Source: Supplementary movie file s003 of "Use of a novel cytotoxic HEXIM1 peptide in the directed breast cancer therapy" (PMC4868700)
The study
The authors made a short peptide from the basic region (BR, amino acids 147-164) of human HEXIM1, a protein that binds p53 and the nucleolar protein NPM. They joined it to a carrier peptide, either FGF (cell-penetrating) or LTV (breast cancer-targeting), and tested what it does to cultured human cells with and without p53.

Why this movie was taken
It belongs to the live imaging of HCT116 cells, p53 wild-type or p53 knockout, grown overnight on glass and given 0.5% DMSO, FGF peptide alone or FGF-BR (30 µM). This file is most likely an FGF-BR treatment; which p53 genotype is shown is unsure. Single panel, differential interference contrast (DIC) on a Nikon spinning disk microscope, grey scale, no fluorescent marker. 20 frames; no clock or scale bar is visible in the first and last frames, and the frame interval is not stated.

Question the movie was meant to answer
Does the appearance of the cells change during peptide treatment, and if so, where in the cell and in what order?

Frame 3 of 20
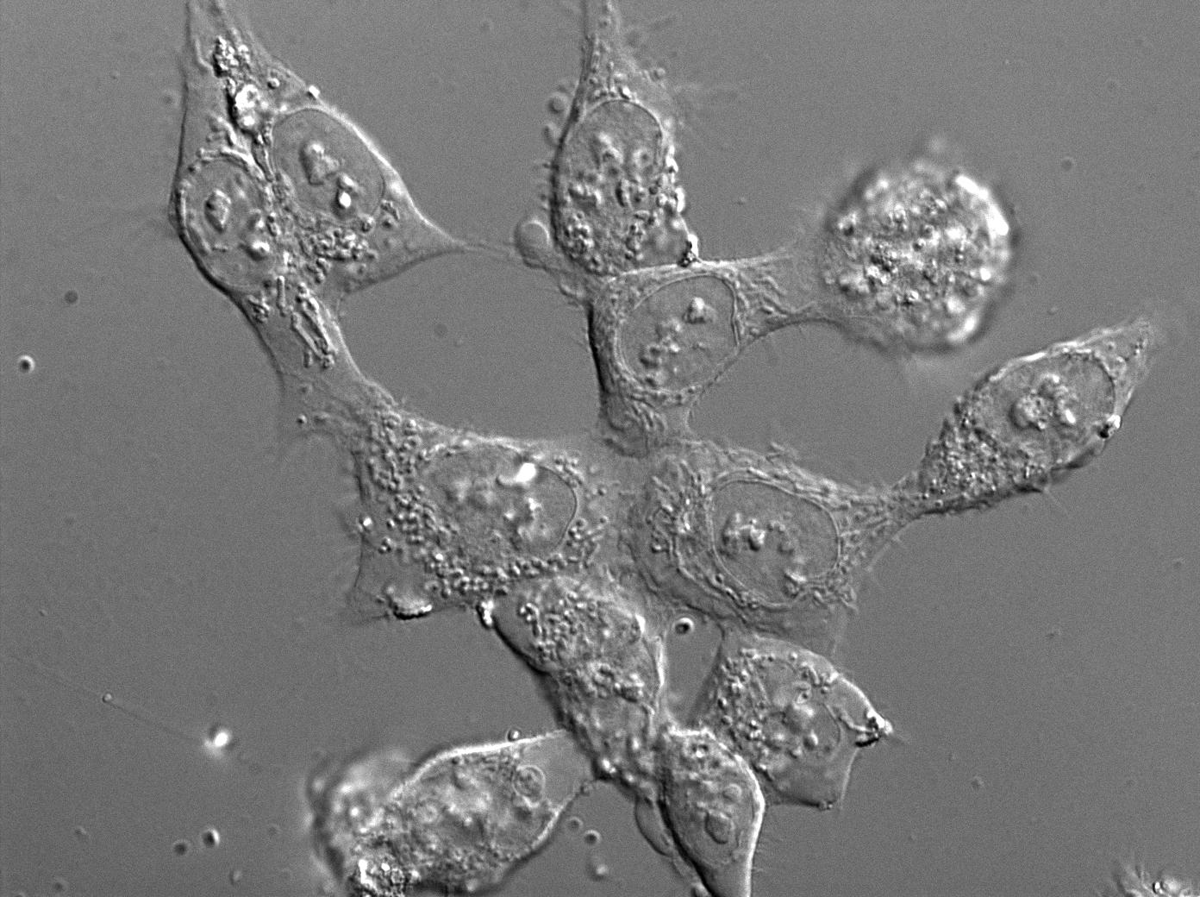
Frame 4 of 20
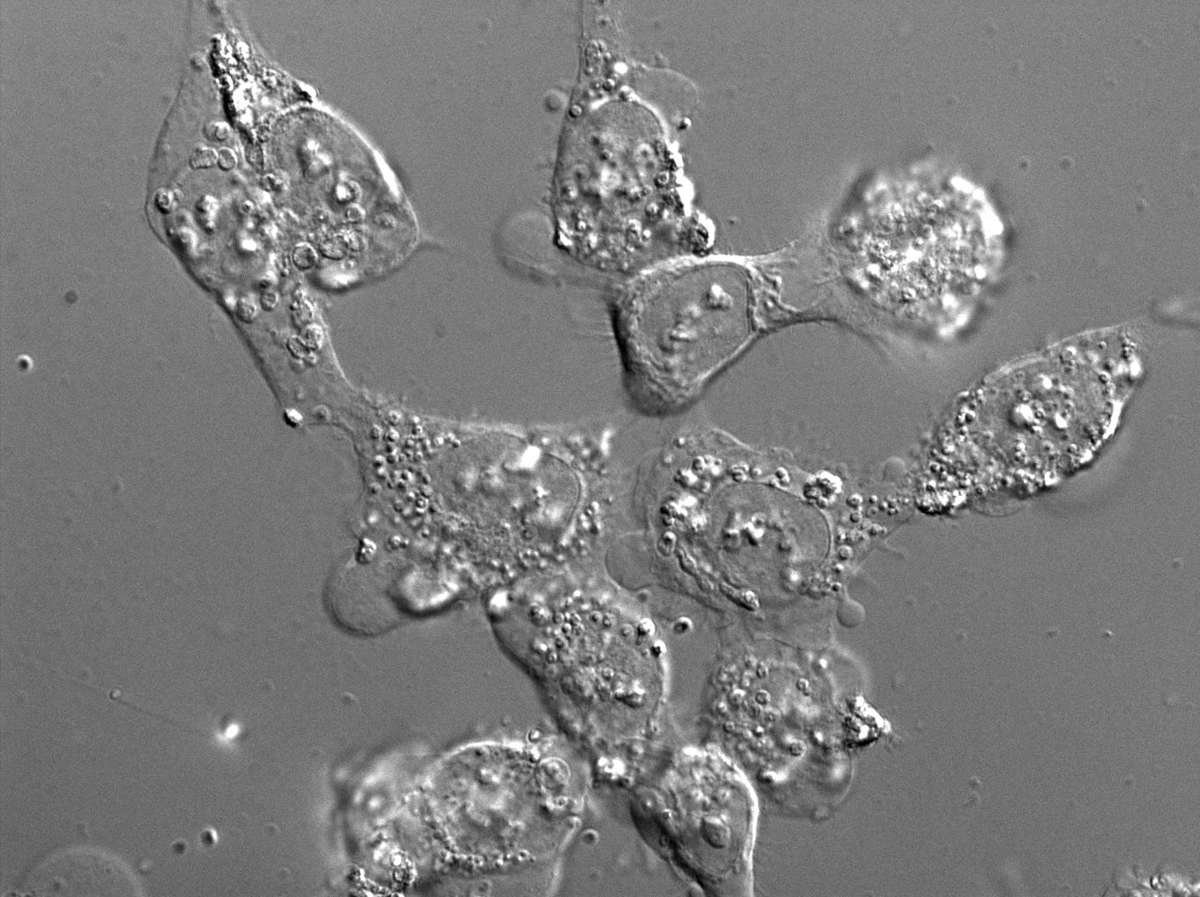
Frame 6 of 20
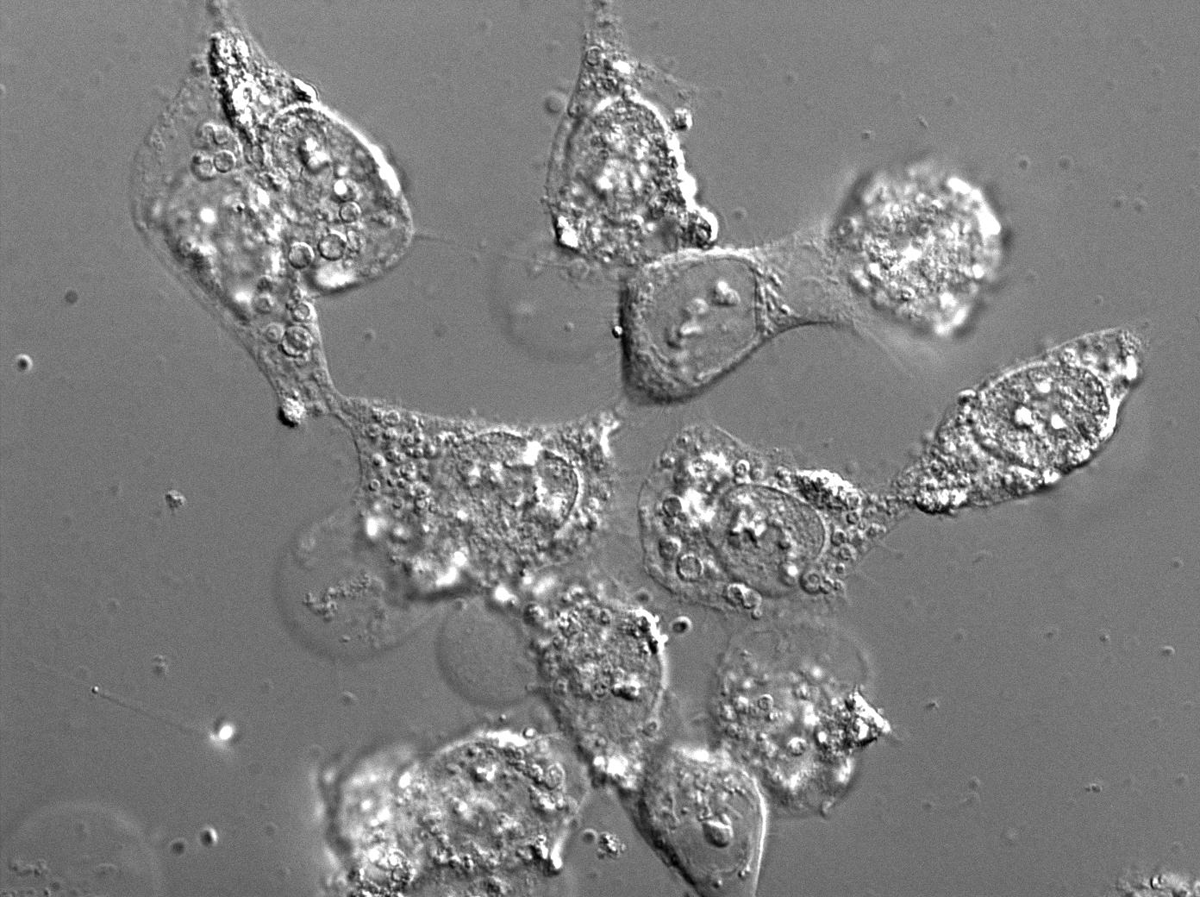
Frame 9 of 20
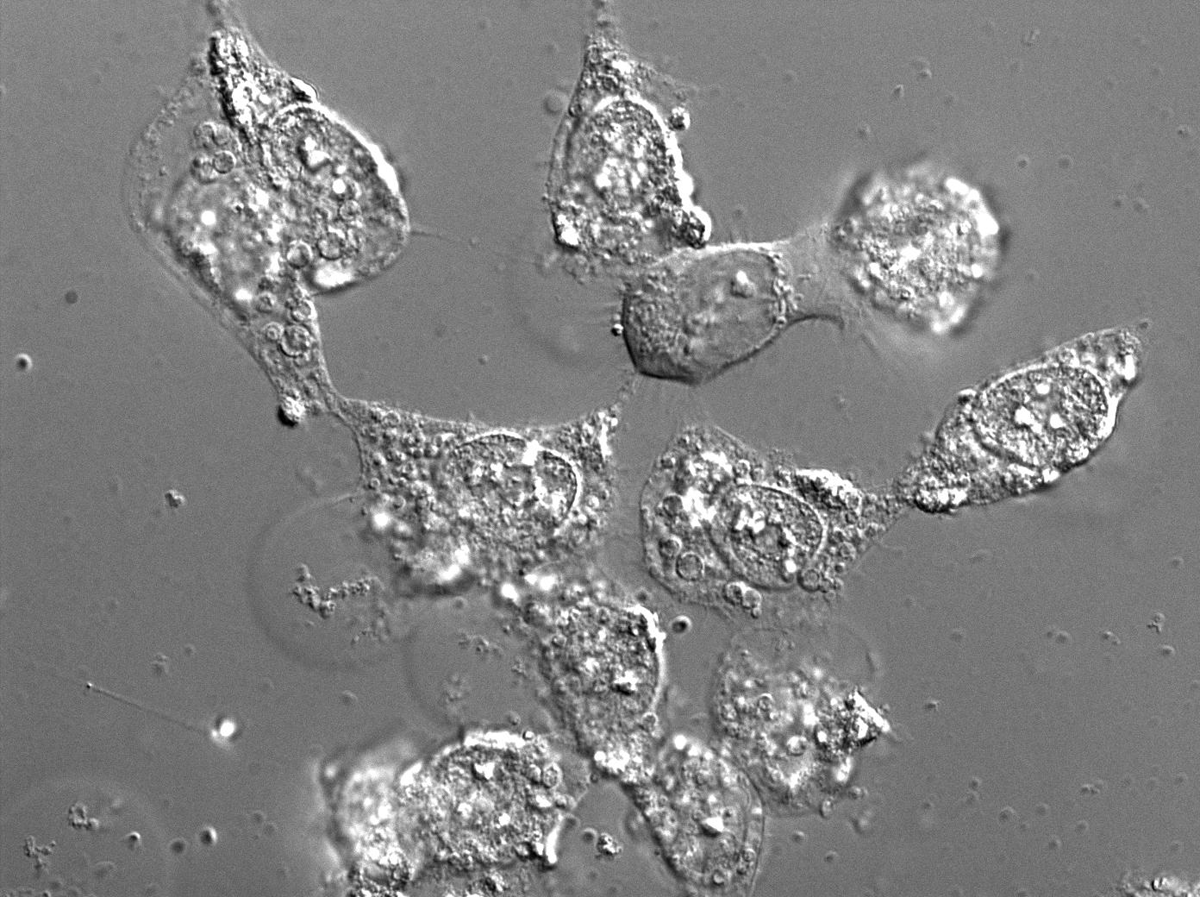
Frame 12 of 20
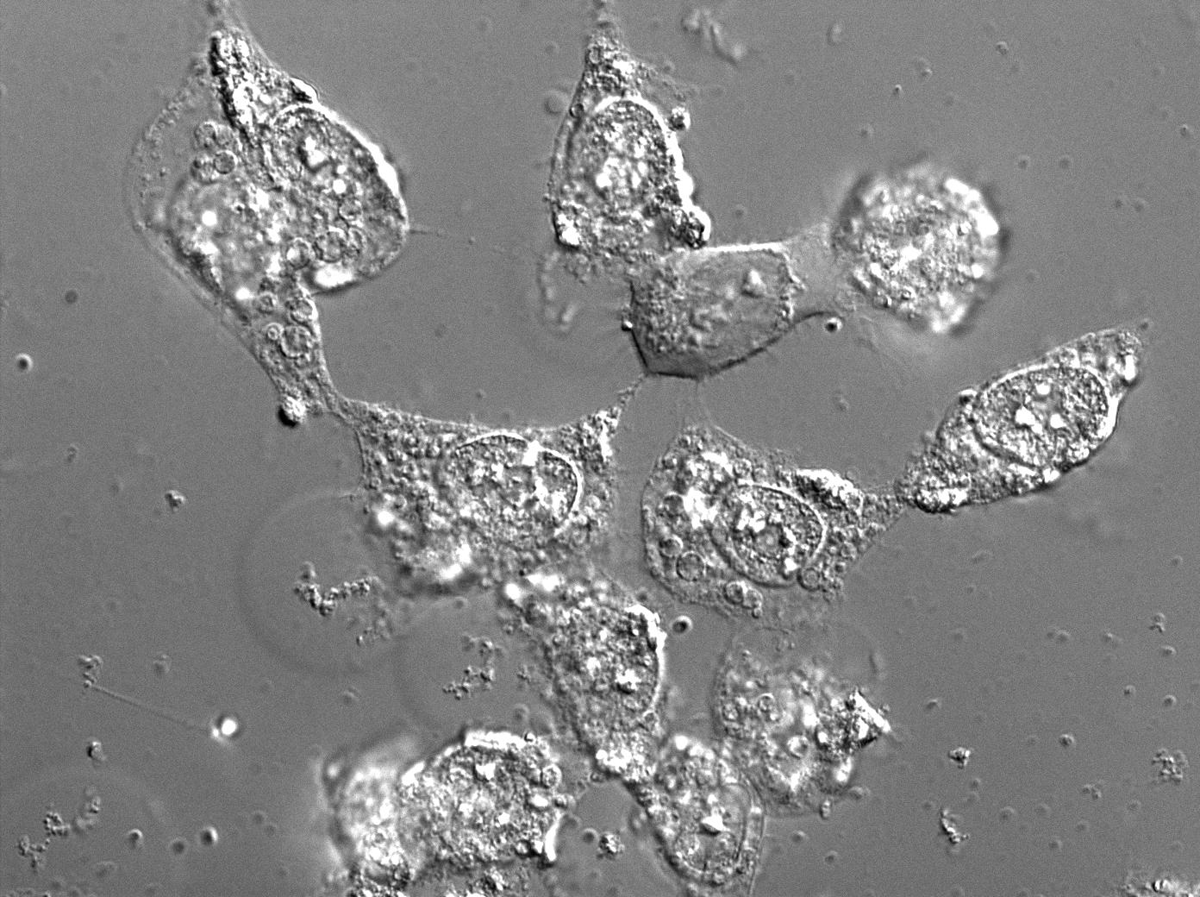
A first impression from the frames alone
One cell resists a treatment that stops all its neighbours and keeps contracting to the end. Seen: between frames 3 and 4 this cell draws its lower end out of the group while its neighbours granulate and bleb. It then keeps its shaded relief, a smooth nuclear outline and slow margin retraction to frame 20, whereas the others stop changing shape by about frame 9. It never inflates a large clear bleb. Known: sustained contraction of this kind normally needs ATP and an intact actomyosin cortex. Inference: it either received less effective peptide or withstood the damage better, through membrane composition, cell-cycle state, repair, or early loss of junctional coupling to dying neighbours. It lies under a lysing sphere and in the same medium, so simple lack of exposure is not an obvious explanation. The delay is clear, but this is one cell.

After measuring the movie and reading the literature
One cell stays active while neighbours die
In a field of cancer cells given a toxic peptide, ten of eleven measured cells break down and stop moving within about ten frames, while one pulls free, keeps shrinking and keeps its contents moving as cells do in a movie without cell death, although its insides also change.

No dye, uptake or calcium signal was recorded and the movie stops before this cell's fate, so neither membrane integrity nor survival can be tested. What can be tested is whether it behaves differently, and it does: 1 of 11 measured cells.

From frame 3 the other cells granulate, push out clear blebs and set as if fixed. One flat cell between the upper and two central cells tears free of the latter between frames 3 and 4 and keeps retracting. Its left and lower margins move about 35-43 px by frame 20, while patches in eight other cells shift by 0-1 px from frame 9 to 20.

My first measure of internal movement used fixed boxes, which a moving cell could fool. Repeated with a box that follows the cell and a wider search, the texture correlation between successive frames is 0.51-0.72 in this cell, 0.97-1.00 in all ten others, and 0.47-0.77 in four regions of the control movie. A frozen cell reduced to the same contrast with noise still scores 0.96-0.98. So its contents truly keep rearranging.

Three findings temper the first reading. The cell is affected: thread-like mitochondria become granular, cytoplasm covers part of the nucleus, nucleoli blur and beads appear on its upper edge. A second cell is intermediate, smooth to frame 6 and frozen only at about frame 9. The sphere rests on its lamella, not its body.

The best account is ordinary. In the paper's own overnight assay, this peptide at 30 uM leaves roughly a quarter of the viability signal in both HCT116 lines (Fig. 1D). A partly lethal dose should leave some cells late or spared. Figure 2A shows another, unremarked, in one of two treated fields. The text mentions no such cells. The control movie, without lysis, cannot test repetition.

That the membrane is not grossly ruptured is an inference, helped by pyroptosis work in which movement stops when the membrane becomes permeable. The sudden retraction at frames 3-4 may be partly recoil as neighbours let go. Continued motion afterwards argues against passive collapse but does not prove active myosin. Cause is untested: binding, lipid, repair, local dose, cycle and junctions all remain open.

Nearest outside work is NaD1, a cationic defensin that blebs and lyses tumour cells, more slowly when PIP2 is masked. What is left as new is one cell's time course. Following many cells with a dye to the end would decide whether such cells survive.

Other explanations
1. Already permeable, passive shrinkage or recoil. For: the largest jump (frames 3-4) coincides with neighbours detaching, and recoil may explain that step. Against: 16 more frames of internal rearrangement. 0.1.
2. Drift, focus, low contrast or a measuring error. Against: neighbours shift 0-1 px; contrast, noise and co-moving tests. <0.02.
Sub-cases of the best explanation, not separable here:
3. Lasting resistance or repair with survival. For: about 25% overnight viability signal at this dose. Against: progressive internal change; fate unseen. About 0.3.
4. Locally lower dose, or peptide bound by lysing neighbours. For: touches two early lysing cells. Against: other cells with similar contacts lysed.
5. Cell cycle or junction loss: no evidence either way.

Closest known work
Nearest: the source paper's own Fig. 1D and 2A (opened): incomplete killing at this dose and a spared cell in a still. Left as new: only the time course of one such cell.
PMC3968744 (opened by keyword), nearest outside paper: cationic defensin NaD1 causes large blebs and lysis of tumour cells in minutes; a PIP2-binding domain in HeLa delays permeabilisation. Same: bleb-and-lysis death, cell state can set delay. Different: engineered delay, other peptide.
PMC5682879 (opened by keyword): movement stops at permeabilisation in single macrophages. Different: gasdermin pores.
PMC7914786 (opened by keyword): binding, pore position and repair set resistance to pore-forming toxins. Different: compares cell lines.
PMC5253418 (opened by keyword): NaD1, mitochondrial potential lost with permeability. No outlier described in passages read.
PMC9138867 (opened by keyword): PNC-27 pores in minutes; no single-cell timing found.
PMC8167089 (abstract only) and PMC6376162 (abstract only): ESCRT-III and ferroptosis kinetics; same HEXIM1 peptide on bacteria.

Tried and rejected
Raw frame differences mislead: contrast in lysed cells inflates them. Half-rise of granularity put the outlier at frame 3, apparently early; rejected because of fixed boxes on a moving cell and a low final level. A first script returned nothing. The fixed-box correlation was open to a motion artefact and was replaced by; the result held but the gap narrowed (outlier 0.51-0.72). Fig. 2A is not the same field. Searches returned no paper on single-cell timing with this peptide.

